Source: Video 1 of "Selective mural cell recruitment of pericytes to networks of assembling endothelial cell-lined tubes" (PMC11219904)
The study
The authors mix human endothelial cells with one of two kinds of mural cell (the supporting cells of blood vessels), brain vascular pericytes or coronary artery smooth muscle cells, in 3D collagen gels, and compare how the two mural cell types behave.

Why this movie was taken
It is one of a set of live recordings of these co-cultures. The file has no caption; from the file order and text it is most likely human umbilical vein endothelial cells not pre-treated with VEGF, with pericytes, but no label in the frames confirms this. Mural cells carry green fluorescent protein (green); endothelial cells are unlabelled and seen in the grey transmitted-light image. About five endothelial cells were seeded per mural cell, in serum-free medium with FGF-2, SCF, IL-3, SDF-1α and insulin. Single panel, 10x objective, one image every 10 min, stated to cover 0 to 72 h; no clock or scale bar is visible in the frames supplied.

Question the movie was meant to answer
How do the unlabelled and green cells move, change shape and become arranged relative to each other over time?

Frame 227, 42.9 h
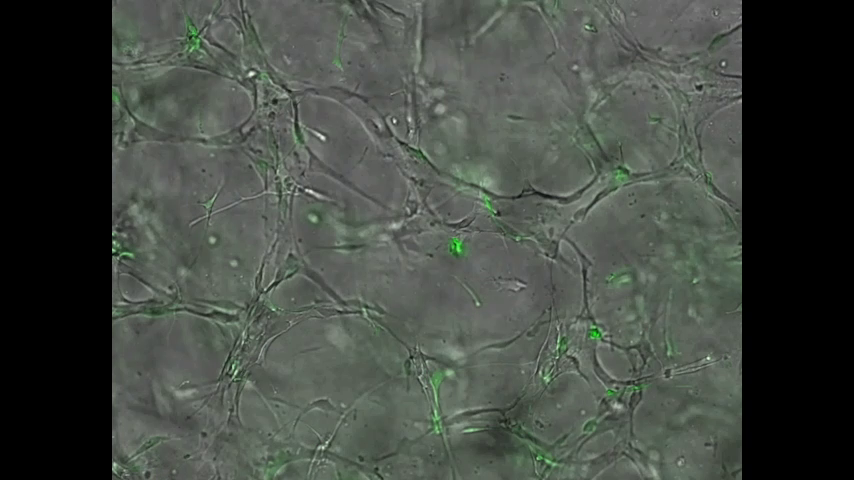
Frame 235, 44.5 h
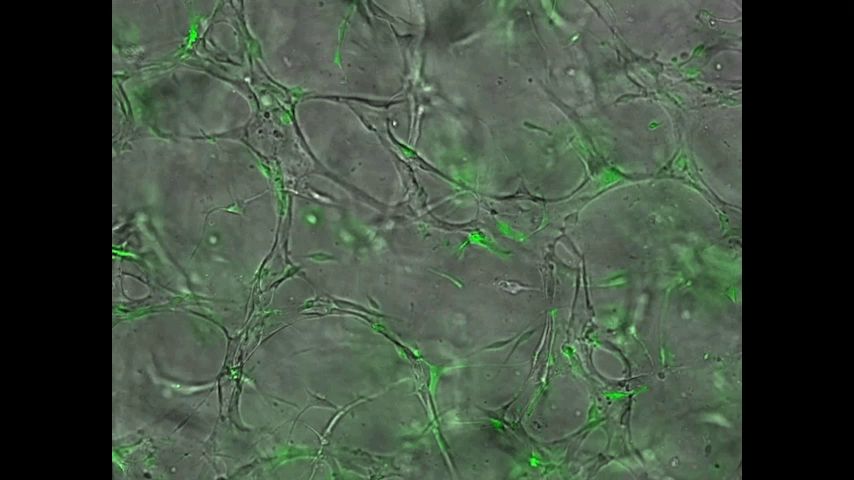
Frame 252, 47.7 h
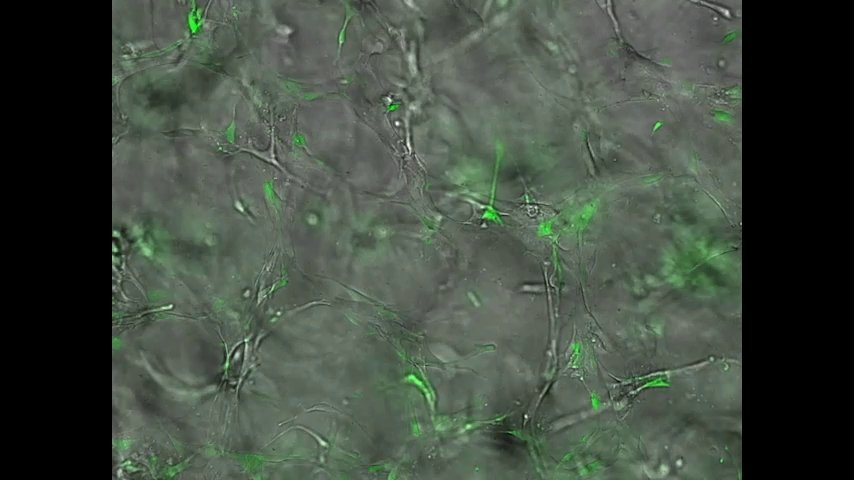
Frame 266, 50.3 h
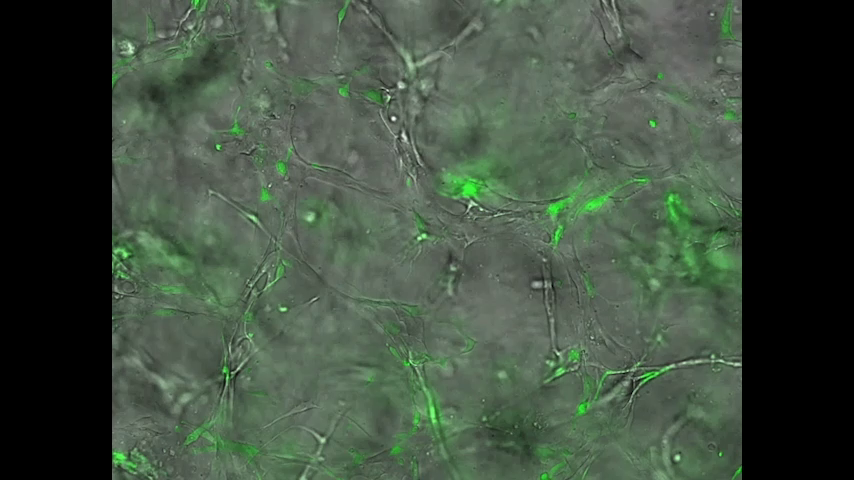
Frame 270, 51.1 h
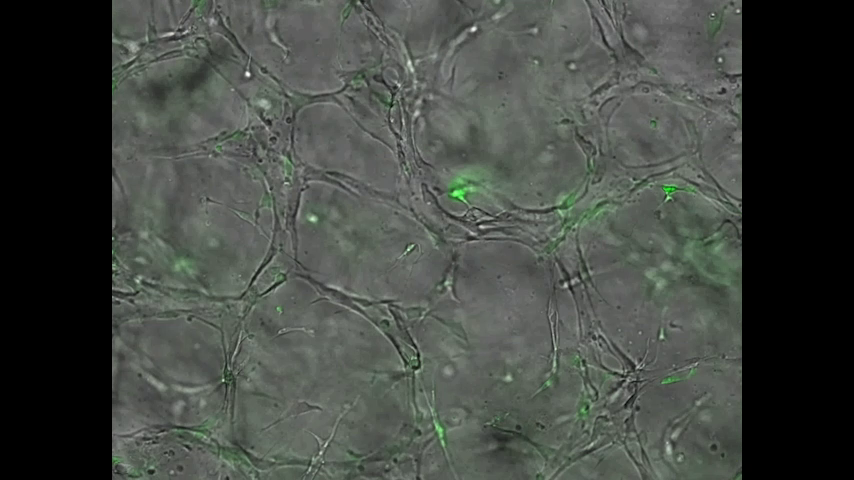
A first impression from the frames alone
An unlabelled cell crosses an established endothelial cord almost at right angles without joining it. Seen: a rod-like or spiky unlabelled cell lies in open collagen beside the vertical cord at 41.0 to 45.2 h. It reaches the cord's edge by 47.3 to 50.3 h, overlies it as a transverse rod at 51.1 to 51.3 h, and an object of similar shape and height lies beyond it at 53.2 to 55.5 h. Progress is slow at first and fastest around the crossing. My notes suggested that the spiky cell was dying or re-elongating into a strand, and missed this path. Known: endothelial cells in such gels usually join cords through VE-cadherin contacts. Inference: this cell may pass above or below the cord on its own collagen track, or it may be a non-incorporating endothelial cell or a mural cell with little GFP. If it is endothelial, meeting a cord is not enough for incorporation. Identity across sampled frames is inferred, and depth is unknown.

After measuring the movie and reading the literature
An unlabelled cell passes two endothelial strands without joining
In one movie, a single unlabelled cell (probably endothelial) was followed across two neighbouring endothelial strands without visibly joining either, most likely by passing just above or below them.

Two things this claim needs cannot be tested here: nothing labels endothelial cells, and there is no depth stack to show contact. What follows rests on one cell crossing two strands.

In these gels unlabelled endothelial cells gather into cords while green mural cells settle on them. The first reader noticed an unlabelled rod-shaped cell that seemed to cross a cord instead of joining it. The movement is real. The cell can be followed through the original images as one unbroken line: it waits left of the strand, moves about 57 pixels right in five image steps, crosses two strands in turn, and parks beyond them. It has no measurable green for most of the track, with weak values late on, where there is green haze.

Its history is richer than reported. A bright unlabelled cell lies along the left strand, meets a green pericyte, rounds up and stays at the strand's tip. A rod then extends left from that spot, re-spreads in open collagen and turns back. The link between the two, at frames 214-216, is inferred.

Did it meet the strands? The recording alternates between two focal settings. Within each, the rod nearly doubles in width and its edges soften by more than half during and after the passage. The strands it crossed do not lose sharpness over the same frames, so this is not a general focus change, and cell shortening does not explain it. The likeliest reading is that the cell went over or under. Against that, rod and strands were similarly sharp beforehand, so it approached near their depth and touching is possible. A gel shift at frames 264-268 also overlaps the start of the passage. The statement that meeting a cord is not enough for joining is therefore not shown.

Only 287 of 380 frames are distinct, so stated hours may be stretched by up to half.

One of three other movies opened, Video5, shows a similar but uncertain event that may involve two cells. Video2 and Video3 were only sampled, and my automatic search did not list the known event.

The paper uses these movies for mural cell recruitment. Figures 4, 5 and 6 show fixed cultures and counts; none follows single endothelial cells. The same laboratory has written that endothelial cells migrate and remodel within tunnels they cut in collagen, so a roaming cell is expected. The observation stands; its leading explanation is ordinary. An endothelial nuclear label with z-stacks would settle identity and contact.

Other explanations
1. Real contact: the cell crawls along the surface of the strands, or between them, and does not incorporate. Probability 0.14. For: similar sharpness before crossing and a long wait beside the left strand, about frames 246-266. Against: rod-specific blur during and after crossing. Strand bending was not a clean test: patch shifts after 268 are under 2 px and like those elsewhere, but the gel shift hides the first crossing.
2. Mural cell with little or no GFP: 0.14. For: pericytes migrate strongly in this assay, a green pericyte ran right at nearly the same height at 192-210, and green excess reaches 2-5 levels late in the track. Against: near-zero green for most of the track, and a start on an unlabelled strand.
3. Two objects, or an optical or editing effect: 0.04. Against: uninterrupted track through the unique frames.

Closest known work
Nearest opened: PMC9441561 (passages by keyword), a review from the same laboratory saying that once endothelial cells have cut vascular guidance tunnels, endothelial cells and tube networks can migrate and remodel in the matrix. Same: mobile endothelial cells in this assay. Left as new: one followed cell that leaves a strand and passes two strands without visibly joining.
PMC11219904 (opened): the source; same cultures, different question.
PMC11560913 and PMC3877341: seen in search only; related coculture models, no matching statement in the abstract openings.
Two recalled single-cell motility papers could not be opened and are untested, so the novelty judgement is limited.

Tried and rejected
Splicing, duplicate frames and drift as the cause: rejected. Green tip on the rod: the dot is stationary on the strand. Global defocus as the cause of rod blur: rejected by unchanged strand sharpness. Shortening of the cell as the cause of its width: not supported at matched length. Re-use of the pericyte's path: lines differ by about 5-10 px, not established. Strand position by row minimum: too noisy. Automatic mover search: did not list the known event, not used as a negative.

